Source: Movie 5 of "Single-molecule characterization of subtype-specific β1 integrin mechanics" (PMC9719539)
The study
The authors plate BJ-5ta cells (hTERT-immortalised human foreskin fibroblasts) on passivated glass carrying DNA tension gauge tethers. Each tether presents an integrin ligand and ruptures if one integrin pulls harder than a set limit. They compare ligands for RGD-binding integrins (cRGDfK) and for integrin α4β1 (LDVP).

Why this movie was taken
To follow molecular force in time as cells land and spread. Top row: a cell on RGD tethers, limit 54 pN; bottom row: a cell on LDVP tethers, limit 33 pN. The columns are not labelled; judging from the paper and their look, left is DIC, middle is reflection interference contrast (dark = membrane in close contact with the glass), right is tether rupture. A quenched Cy3 dye lights up on rupture; the map is computed from the fluorescence increase between successive frames, so it should show recent, not accumulated, ruptures. Brightness may not be comparable between rows. One frame per min, clock 1 to 40 min; scale bar 10 µm.

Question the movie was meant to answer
When and where do integrins exert force above each limit as the cell adheres and spreads on each ligand?

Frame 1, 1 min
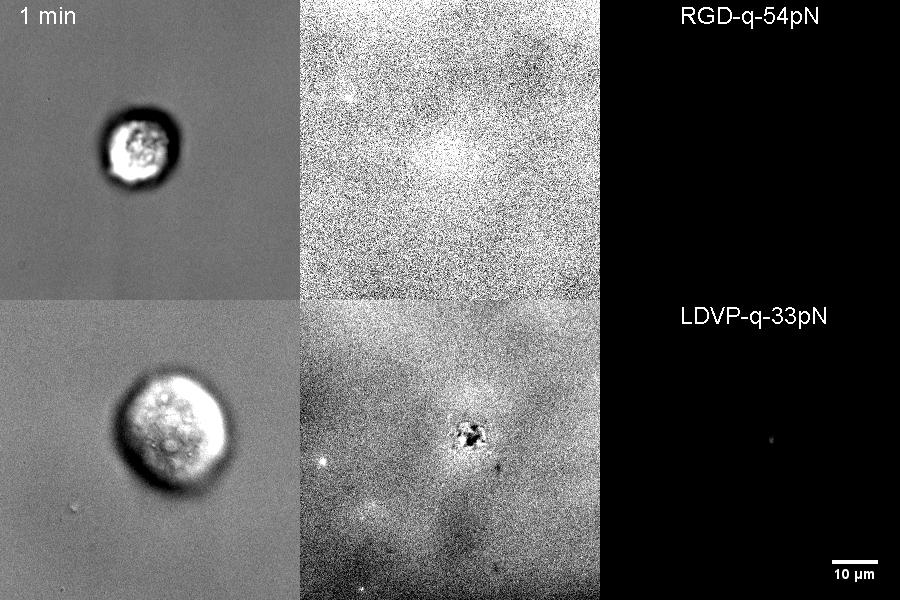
Integrins are the fibroblast's force-bearing link to its surroundings: outside, they grip a ligand; inside, talin and other adaptors couple them to actin, whose flow and myosin-driven contraction pull on the bond. Here the passivated glass leaves the DNA-tethered ligand as the intended foothold. cRGDfK engages RGD-binding integrins such as αvβ3 (α5β1 can also bind), while LDVP engages α4β1, better known from leukocyte adhesion. A tether ruptures only when one integrin pulls beyond roughly 54 pN on RGD or 33 pN on LDVP, so weaker pulls go unseen, and the two limits differ as well as the ligands.

Both fibroblasts are still rounded from suspension, with no lamellipodia. The RGD cell has not yet made detectable close contact: reflection interference shows only a diffuse bright haze beneath it, so its lack of ruptures reflects missing engagement and says nothing yet about integrin strength. The LDVP cell has touched down through a ragged dark patch about 5 µm wide under its centre, far smaller than its roughly 24 µm body. A single faint rupture spot coincides with that patch, suggesting that a few α4β1 integrins may already exceed 33 pN before spreading, though one dim spot is weak evidence.

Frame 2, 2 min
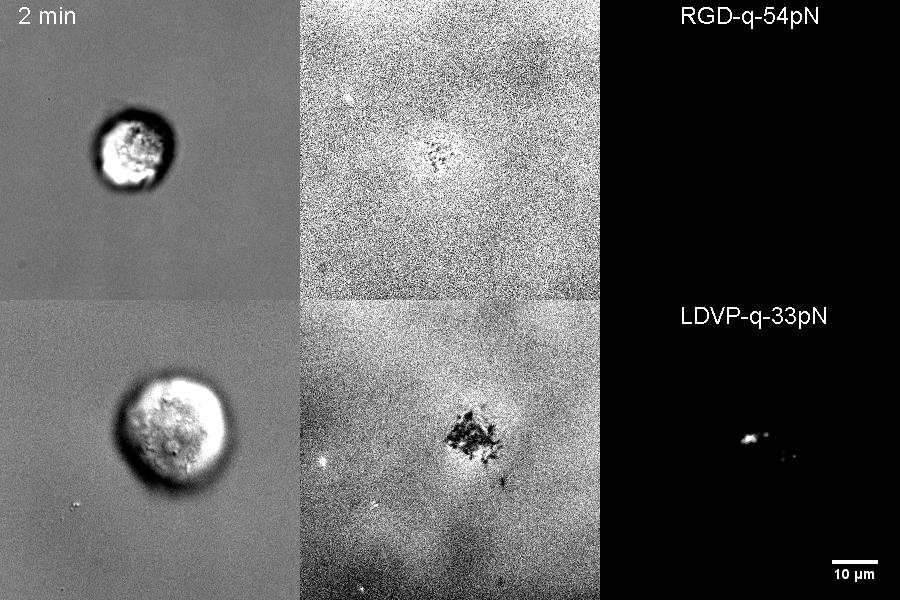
The LDVP cell is enlarging its foothold and now clearly pulling some α4β1 bonds past 33 pN, which strengthens the earlier tentative reading. Its close contact has grown within a minute from a small patch to a ragged area about 12 µm across, while the body above stays round, so the underside is being drawn onto the ligand before any lamellipodium forms. The brightest ruptures lie at one margin of this patch, with fainter spots near the centre and opposite margin, and most of the contact is silent. Newly formed bonds there are probably loaded by cortical actin flow or contraction, although membrane peeling locally could also strain them.

The RGD cell has just touched down: fine dark dots appear in a cluster about 6–7 µm wide beneath its centre, perhaps tips of microvilli or membrane folds. No ruptures accompany them; with so little contact and a higher limit, its integrins may be unbound, weakly loaded, or pulling below 54 pN.

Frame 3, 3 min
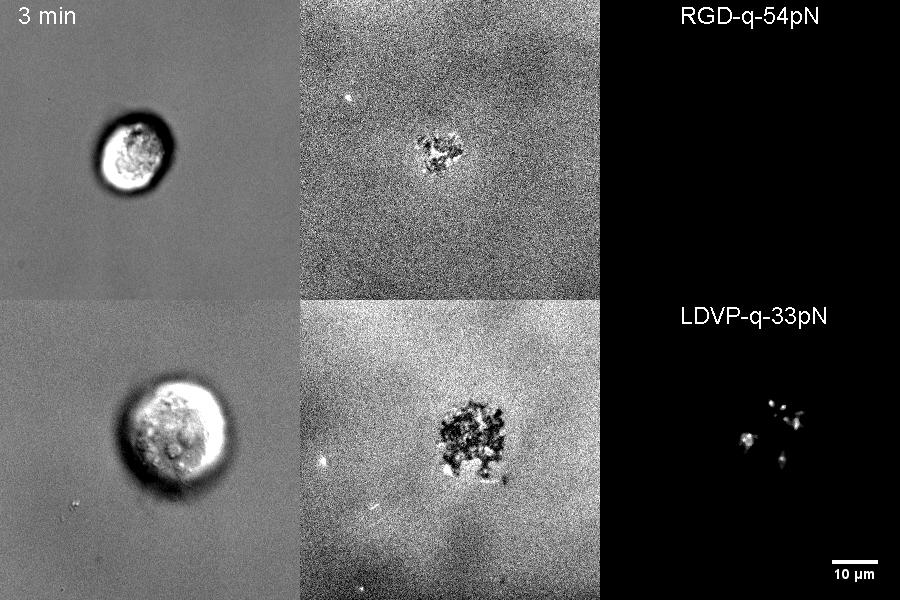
The LDVP cell is now loading α4β1 past 33 pN around the rim of its foothold. Its close contact has filled in and widened to about 15 µm under a body that is still round. New ruptures have appeared along its upper and right margins, the site at the left margin is still rupturing tethers, and another spot lies near a gap in the lower edge. The middle of the patch is silent. Freshly formed bonds at the advancing rim are probably being pulled by cortical actin flow, while older central bonds are weakly loaded or their tethers already spent. Membrane bending up at the contact edge could also strain bonds there.

The RGD cell's scattered dots have merged into ragged patches about 10 µm across, so its touchdown is maturing into adhesion, yet no ruptures show. Lack of contact is now a weaker explanation, since the LDVP cell ruptured tethers beneath a smaller patch. Forces below 54 pN are more plausible, but the differing limits prevent a direct comparison of the integrins.

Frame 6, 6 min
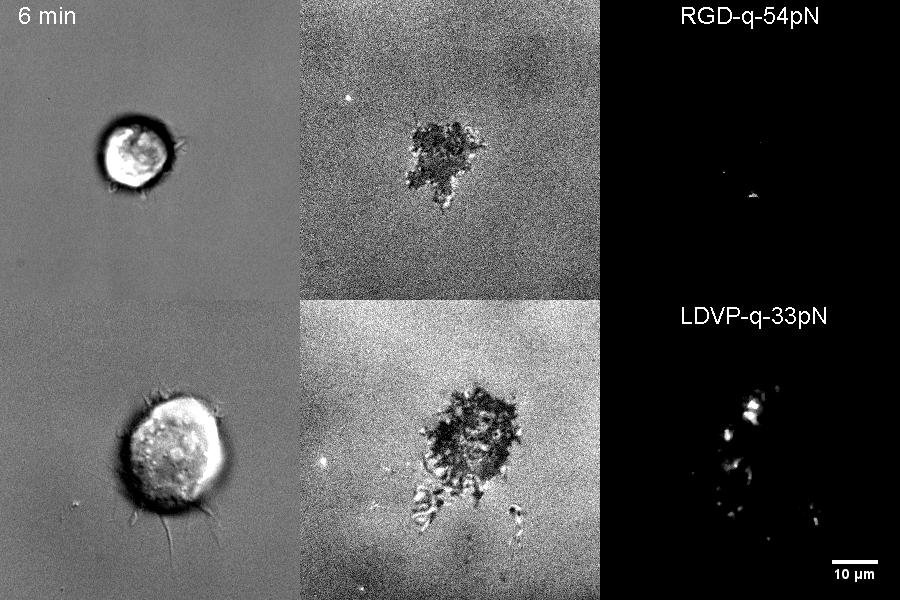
Both fibroblasts have begun probing outward with filopodia, and the RGD cell is pulling its first integrins past 54 pN. The RGD cell's contact has consolidated and grown to roughly 17 µm across, including its ragged projections. The brightest of its few ruptures lies at the tip of the lower projection, while most of the contact stays silent. So adhesion preceded detectable high force by several minutes, which supports the idea that its bonds were present but loaded too weakly, perhaps because talin and actin linkage or contractility was still developing.

The LDVP cell's main contact is now about 21 µm wide, and its ruptures have shifted from the upper and right rim to the upper-left, left and lower-left. Force therefore turns over locally, probably as fresh bonds form and nearby tethers are spent. Ruptures also mark a detached contact along one lower filopodium, so α4β1 can bear over 33 pN outside the main footprint. Actin retrograde flow within filopodia is a likely source, though filopodial bending or peeling could contribute. Neither cell shows a broad lamellipodium yet.

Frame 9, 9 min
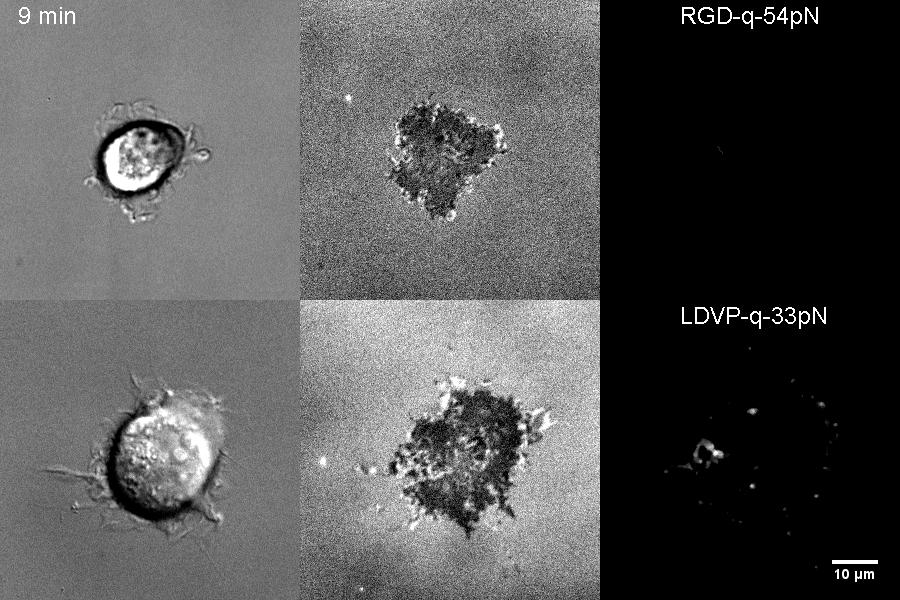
Both fibroblasts have shifted from probing to spreading, probably because actin polymerisation is now driving thin, ruffled protrusions beyond their still-rounded bodies. The RGD cell's contact has widened from about 17 to 25 µm, yet only rare, faint ruptures appear and the earlier one at its lower projection has not persisted. Its early spreading therefore needs few integrin pulls above 54 pN; weaker RGD bonds can probably support it.

In the LDVP cell, α4β1 produced a strong burst of ruptures at the left margin at 7–8 min, as ragged contact expanded there. By 9 min this has faded to a ring with a tail along a left-hand filopodium, while small spots trace the opposite rim. The hollow centre suggests that tethers were spent there, although local unloading or detachment could look the same. High force thus comes in local bursts at spreading margins, while much of the established contact stays quiet.

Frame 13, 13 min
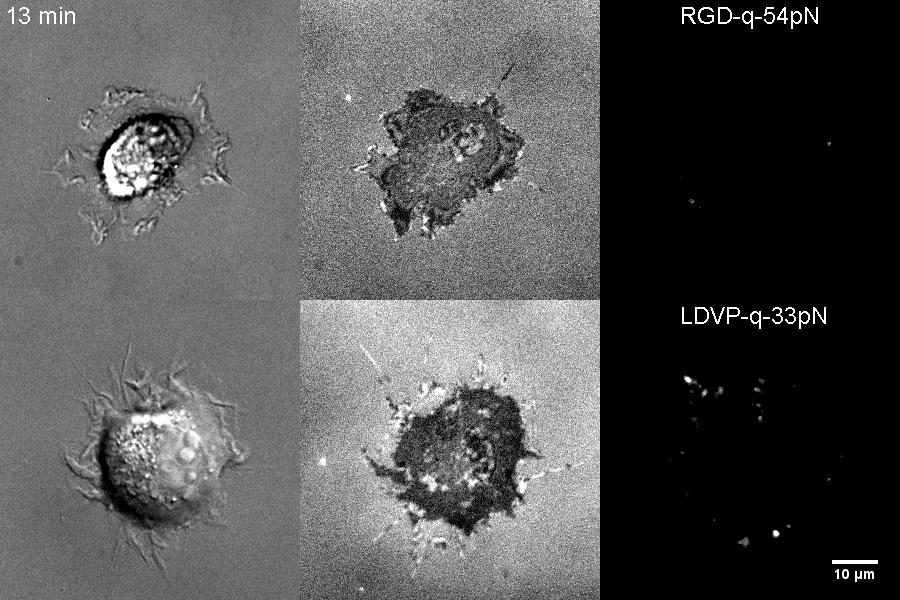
The two fibroblasts are now diverging in how they spread. The RGD cell has pushed thin, ruffled lamellipodia outward, probably by branched-actin assembly, widening its contact from about 25 to just over 30 µm while its body stays rounded. Its underside has also differentiated into a darker margin around a paler interior, suggesting closest contact at the advancing edge, though thinness alone can darken a lamella. Only a few small ruptures appear each minute, mostly at the periphery, so this growth still needs few pulls above 54 pN.

The LDVP cell is spreading too, but behind a fringe of radial filopodia, with only a narrow thin veil beside its dome. Its continuous contact has grown in area by about a third since 9 min, to roughly 30 µm across. Its α4β1 ruptures peaked as a broken ring at 11 min, then thinned to clusters at the upper and lower edges by 13 min. Over 10–13 min most of the rupture signal lay in the filopodial fringe beyond the continuous contact. Filopodia probably reach intact tethers and load them through actin retrograde flow, and the contact may then fill in behind them.

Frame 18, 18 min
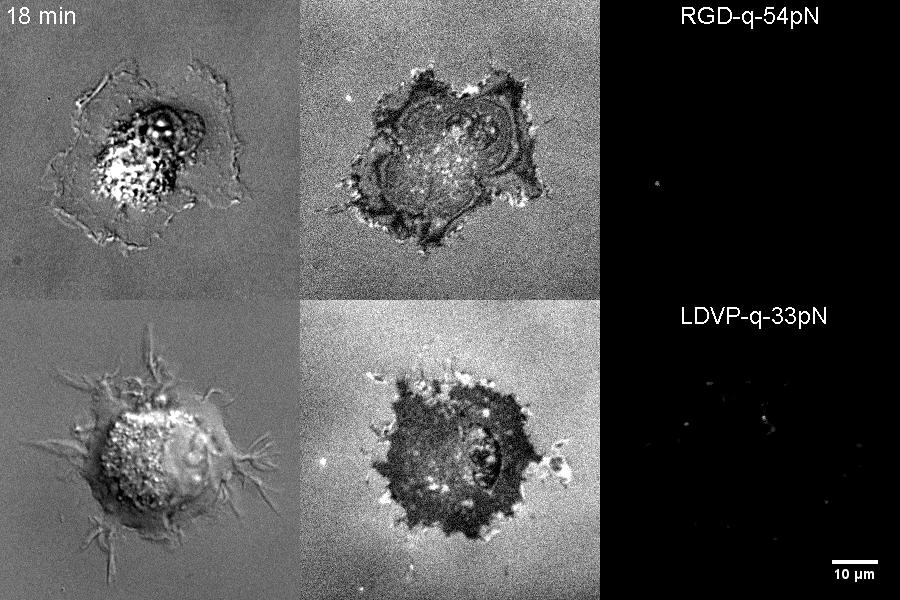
The RGD cell is flattening into a spread fibroblast: its ruffles have joined into a nearly continuous lamellipodial rim, the contact has widened to about 40 µm, and the rounded body is losing height. Interference bands inside the dark margin suggest the thin lamella thickens toward the body. Only zero to a few ruptures appear each minute, so actin-driven growth on RGD still proceeds almost without pulls above 54 pN; weaker bonds probably hold the new membrane.

The LDVP cell remains domed, its filopodia now gathered partly into radial tufts. Its α4β1 ruptures flared at 14–15 min around a notch in the upper contact edge, thinned by 17 min to a broken line running from that edge to about 8 µm inside as close contact filled the notch, and were faint by 18 min. High force therefore accompanied the filling-in of contact here, and it has begun to move inward from the fringe. Local tether depletion or weaker pulling could explain the fading. The footprint has grown in area by roughly another quarter, to about 35 µm across, still without a broad lamellipodium.

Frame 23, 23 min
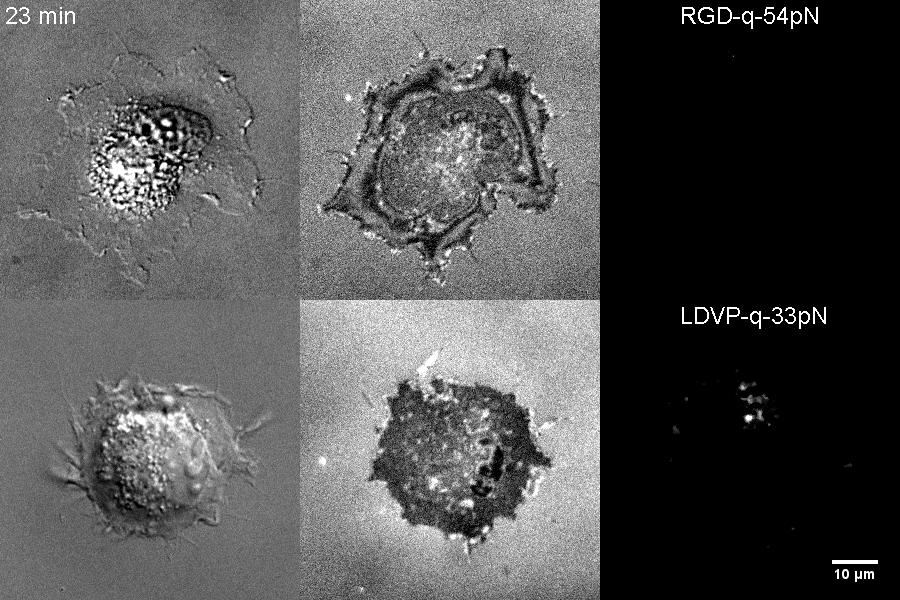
The RGD cell keeps spreading with almost no pulls above 54 pN: its contact grows to about 50 µm between pointed corners, with only isolated faint ruptures. Lamellipodia have filled shallow bays, but a lower-right notch remains, perhaps where adhesion or actin assembly lags. Its darkest band now lies inside a greyer outer lamella, so the dark margin I linked at 13 min to closest contact at the edge probably reflects lamella thickness as well.

The LDVP cell barely widens and withdraws or folds back many long filopodia, yet α4β1 force rises again, now almost entirely inside the continuous contact instead of in the fringe. At 19 min ruptures reappear both near the former upper notch and about 10 µm inside, beneath the rim of the domed body. They peak just inside the upper edge at 20 min, then scatter and recluster up to about 8 µm inside by 23 min. Intact tethers therefore remained, weakening complete depletion as the reason for the fading by 18 min. Surface folds overlie this sector, so membrane re-engagement or local peeling could load bonds there, as could renewed actomyosin pulling.

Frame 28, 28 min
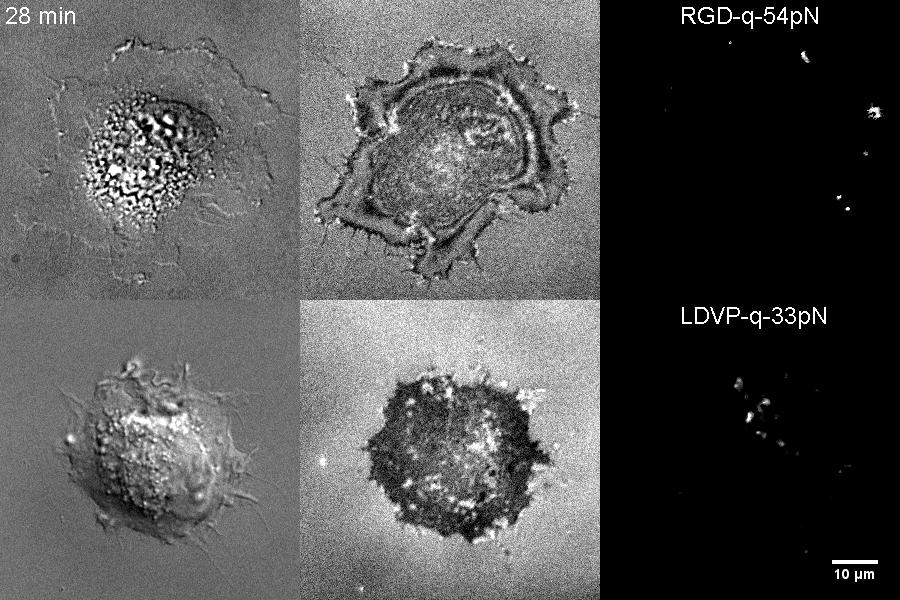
The RGD cell has started pulling integrins past 54 pN repeatedly at its advancing edge. Nearly silent at 23–25 min apart from one bright spot on the upper rim at 24 min, it ruptured a cluster of tethers at the upper-right corner at 26 min as that corner ruffled and pushed outward. The signal weakened to small spots at 27 min, then flared there again at 28 min, with further spots along the upper rim and in the lower-right lobe. Its contact now spans about 57 µm. Nascent adhesions there are probably coupling to actin retrograde flow or myosin-driven contraction, though ruffle lifting could also strain bonds. The silent interior shows that most adhesion still needs no such force.

The LDVP cell stays domed and about 40 µm wide while its filopodia keep rearranging. Its α4β1 ruptures now form a scattered trail from the upper edge to about 14 µm inside, crossing the folded thin margin and continuing beneath the dome; at 26 min nearly all of them lay well inside the edge. Paler patches near some spots suggest membrane lifting, so peeling may contribute alongside actomyosin pulling.

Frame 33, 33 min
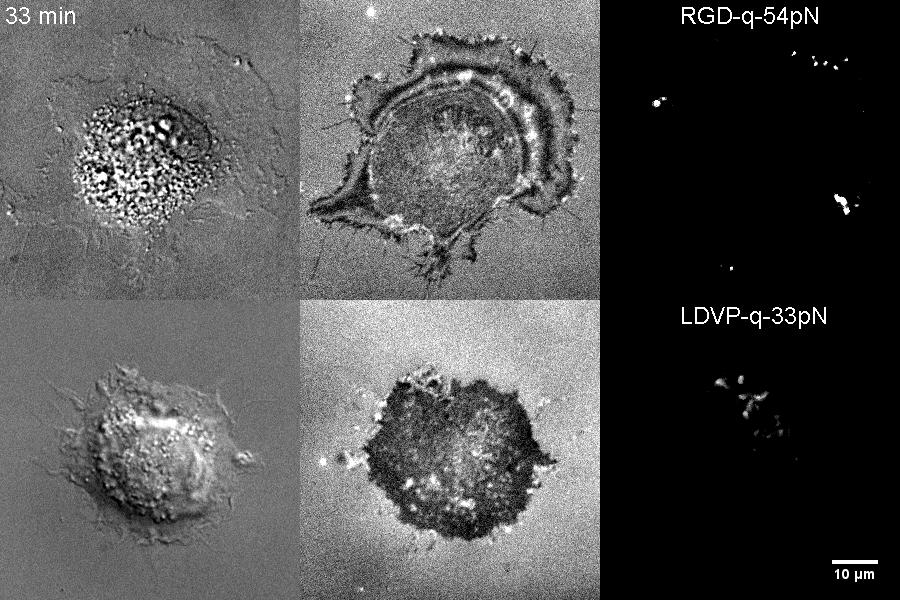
The RGD cell is becoming polarised, and its integrins keep exceeding 54 pN at the same corners for minutes at a time. Its broad lamella persists along the upper and right sides, while the lower-left and bottom lobes narrow into points with fine filopodia or retraction fibres, so its overall spread area has levelled off. The upper-right hotspot lasts until 30 min and is gone by 31 min, as its corner stops advancing and its flanks fill in. The lower-right lobe takes over, rupturing tethers strongly from 30 to 33 min beside the inward-curved edge. That corner probably anchors contractile actomyosin tension; in CHO cells, 54 pN ruptures likewise stay peripheral in the first hour, and at 2 h they fall when myosin II is inhibited (PMC5109487). A row of spots along the upper-right rim at 32–33 min and a bright patch in the upper-left lobe at 33 min suggest adhesions there are also being loaded. The narrowing lobes are nearly silent, so edge withdrawal alone does not readily break 54 pN tethers.

The LDVP cell keeps its size and dome. Its α4β1 ruptures dim at 29–31 min, then return as curved threads from the mottled upper edge inward. Such shapes perhaps trace moving membrane folds or lifting borders, keeping peeling plausible here.

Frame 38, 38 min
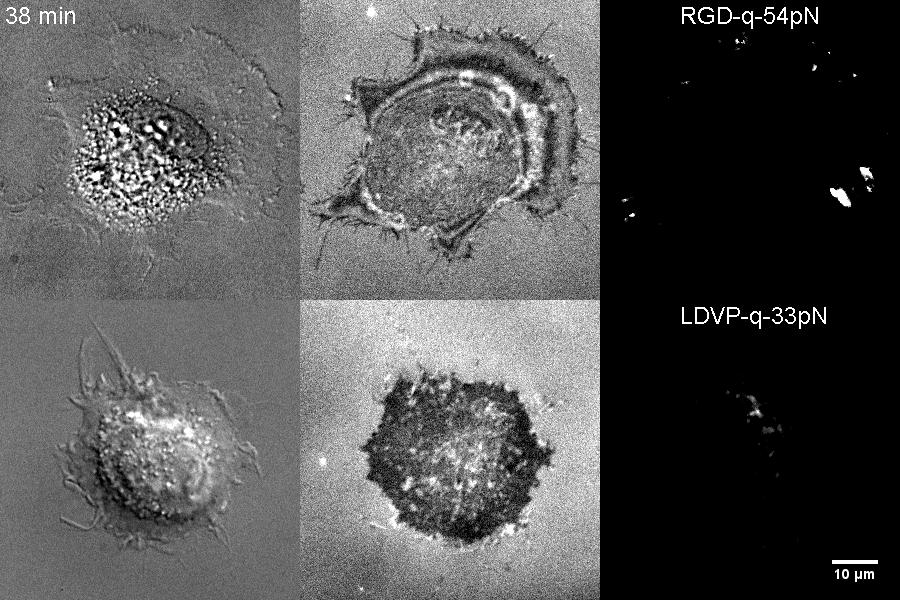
The RGD cell's integrins now pass loads above 54 pN between its corners as it becomes more angular. The lower-right hotspot fades after 33 min, small ruptures line the lower-left edge and bottom lobe at 34–35 min, the bottom lobe flares at 36 min and the left end of the upper lamella at 37 min. At 38 min the lower-right lobe and adjoining right edge rupture tethers in two large patches, the strongest signals this cell has shown, and small spots appear at the lower-left tip. The upper-left lobe sharpens into a triangle as the bottom lobe shortens, probably because actomyosin bundles tension the inward-curved edges between adhesive corners. The bottom flare corrects my 33 min view of the narrowing lobes as nearly silent: they can reach this force, and retraction may contribute.

The LDVP cell stays domed. Its α4β1 ruptures dim at 35–37 min, then partly recover well inside the contact by 38 min. The mottled upper edge has meanwhile settled into closer contact, making lifting of that border a weaker explanation, though local peeling inside remains possible. Long new protrusions at the upper left lack detectable close contact and bear no ruptures.

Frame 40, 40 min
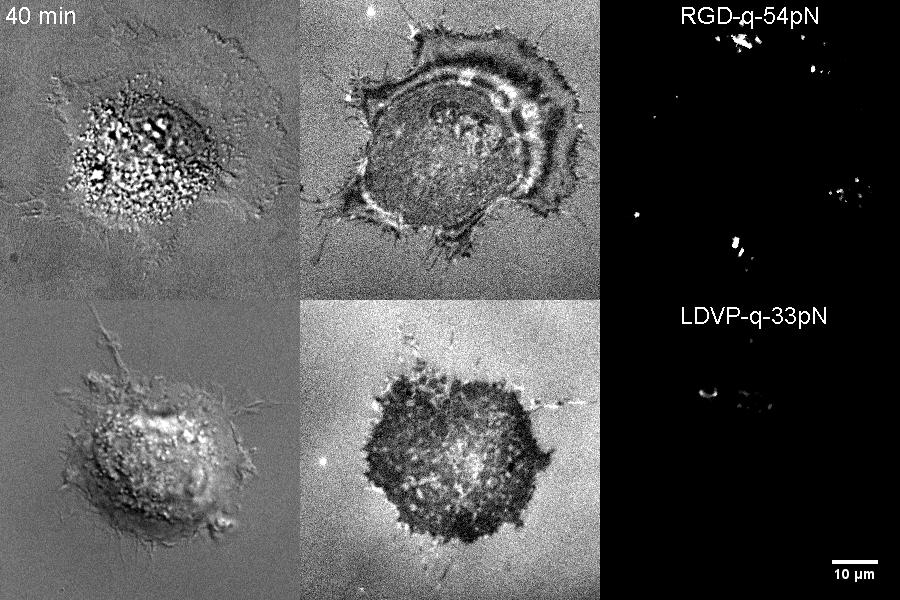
The RGD cell's integrins again hand loads above 54 pN from one corner to another while its lower-left lobe withdraws by about 5 µm, leaving fine retraction fibres. The lower-right lobe ruptures tethers even more strongly at 39 min, then drops to scattered specks at 40 min as the left part of the upper lamella, already active at 39 min, and the bottom lobe flare. Actomyosin tension probably shifts among adhesive corners, though spent tethers could also quiet the lower-right lobe. Smaller ruptures at the withdrawing lower-left tip suggest that retraction can strain some bonds past this limit.

The LDVP cell's inner ruptures fade, and a small α4β1 crescent appears near its upper-left border, where close contact became mottled again from 39 min. This revives membrane lifting or re-engagement as a source of load there, which I downgraded at 38 min.

Over 40 minutes, this RGD cell spread widely with few early pulls above 54 pN, then concentrated them at its margins, most strongly after its spread area had levelled off. The LDVP cell exceeded 33 pN soon after landing yet stayed domed; because ligand and limit both differ, this pair cannot rank the integrins by strength.

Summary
Integrins grip tethered ligand outside the cell and link through talin to actin inside, so polymerisation, flow and myosin can load single bonds; a tether ruptures only above its limit. The RGD fibroblast touched down at 2 min and ruptured its first few tethers by 6 min. From 9 to 25 min it spread by ruffled lamellipodia, from about 25 to over 50 µm, with only rare ruptures. From 26 min its integrins exceeded 54 pN at the advancing upper-right corner. After its area levelled off near 28 min, hotspots lasting from one to several minutes moved among corners as the cell became angular, strongest at 38–40 min, probably under actomyosin tension.

The LDVP fibroblast, already in contact at 1 min, clearly ruptured tethers by 2 min. Its α4β1 force ringed the growing foothold, peaked at the left margin at 7–8 min and lay mostly in the ragged, filopodial fringe until 13 min, while the contact kept filling in. From about 19 min most ruptures lay inside the contact, in the upper sector. It stayed domed, about 40 µm wide and rich in filopodia.

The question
Partly answered. On LDVP, pulls above 33 pN began with first contact (faint at 1 min, clear at 2 min), favoured the rim and filopodia (3–13 min), followed a filling notch inward (14–17 min), nearly faded at 18 min, then returned near the upper edge and about 10–14 µm inside (19–28 min), recurring there to 40 min. On RGD, pulls above 54 pN were few from 6 to 25 min, then concentrated at margins and corners (26–40 min).

Timing and place are clear for these two cells. Ligand effects are not, because the limits differ and each condition has one cell. Silence may mean weak pulling, no bond or spent tethers, and rupture does not identify the force source.

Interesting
First, the LDVP cell spread behind filopodia without a broad lamella, despite early force. In other cells, paxillin binding to the α4 tail inhibits spreading and lamellipodia (PMC3561355), and Rac-deficient fibroblasts spread by filopodia with veils filling in between (PMC3817791), so α4β1 may curb Rac-driven sheets. Low confidence, since cells vary. Test many cells on both ligands at the same limit and ligand density, with a Rac sensor and paxillin-binding-deficient α4.

Second, LDVP ruptures moved from the fringe to the inside of the upper sector, from the folded margin to beneath the dome, sometimes as curved threads (19–40 min). Membrane may lift and re-engage there, or actomyosin may load inner bonds. The pattern is clear; the cause is uncertain. Image membrane, actin and α4β1 by TIRF every few seconds, with and without myosin inhibition.

Third, RGD hotspots strengthened only after spreading stopped, then alternated between corners while the lower lobes withdrew (36–40 min). Tension may be redistributed among adhesions, local tethers may run out, or retraction may strain bonds. In CHO cells 54 pN ruptures depend on myosin II (PMC5109487). Moderate confidence in the alternation, low in the cause. Compare accumulated rupture maps with reversible tension probes, while imaging paxillin and myosin.

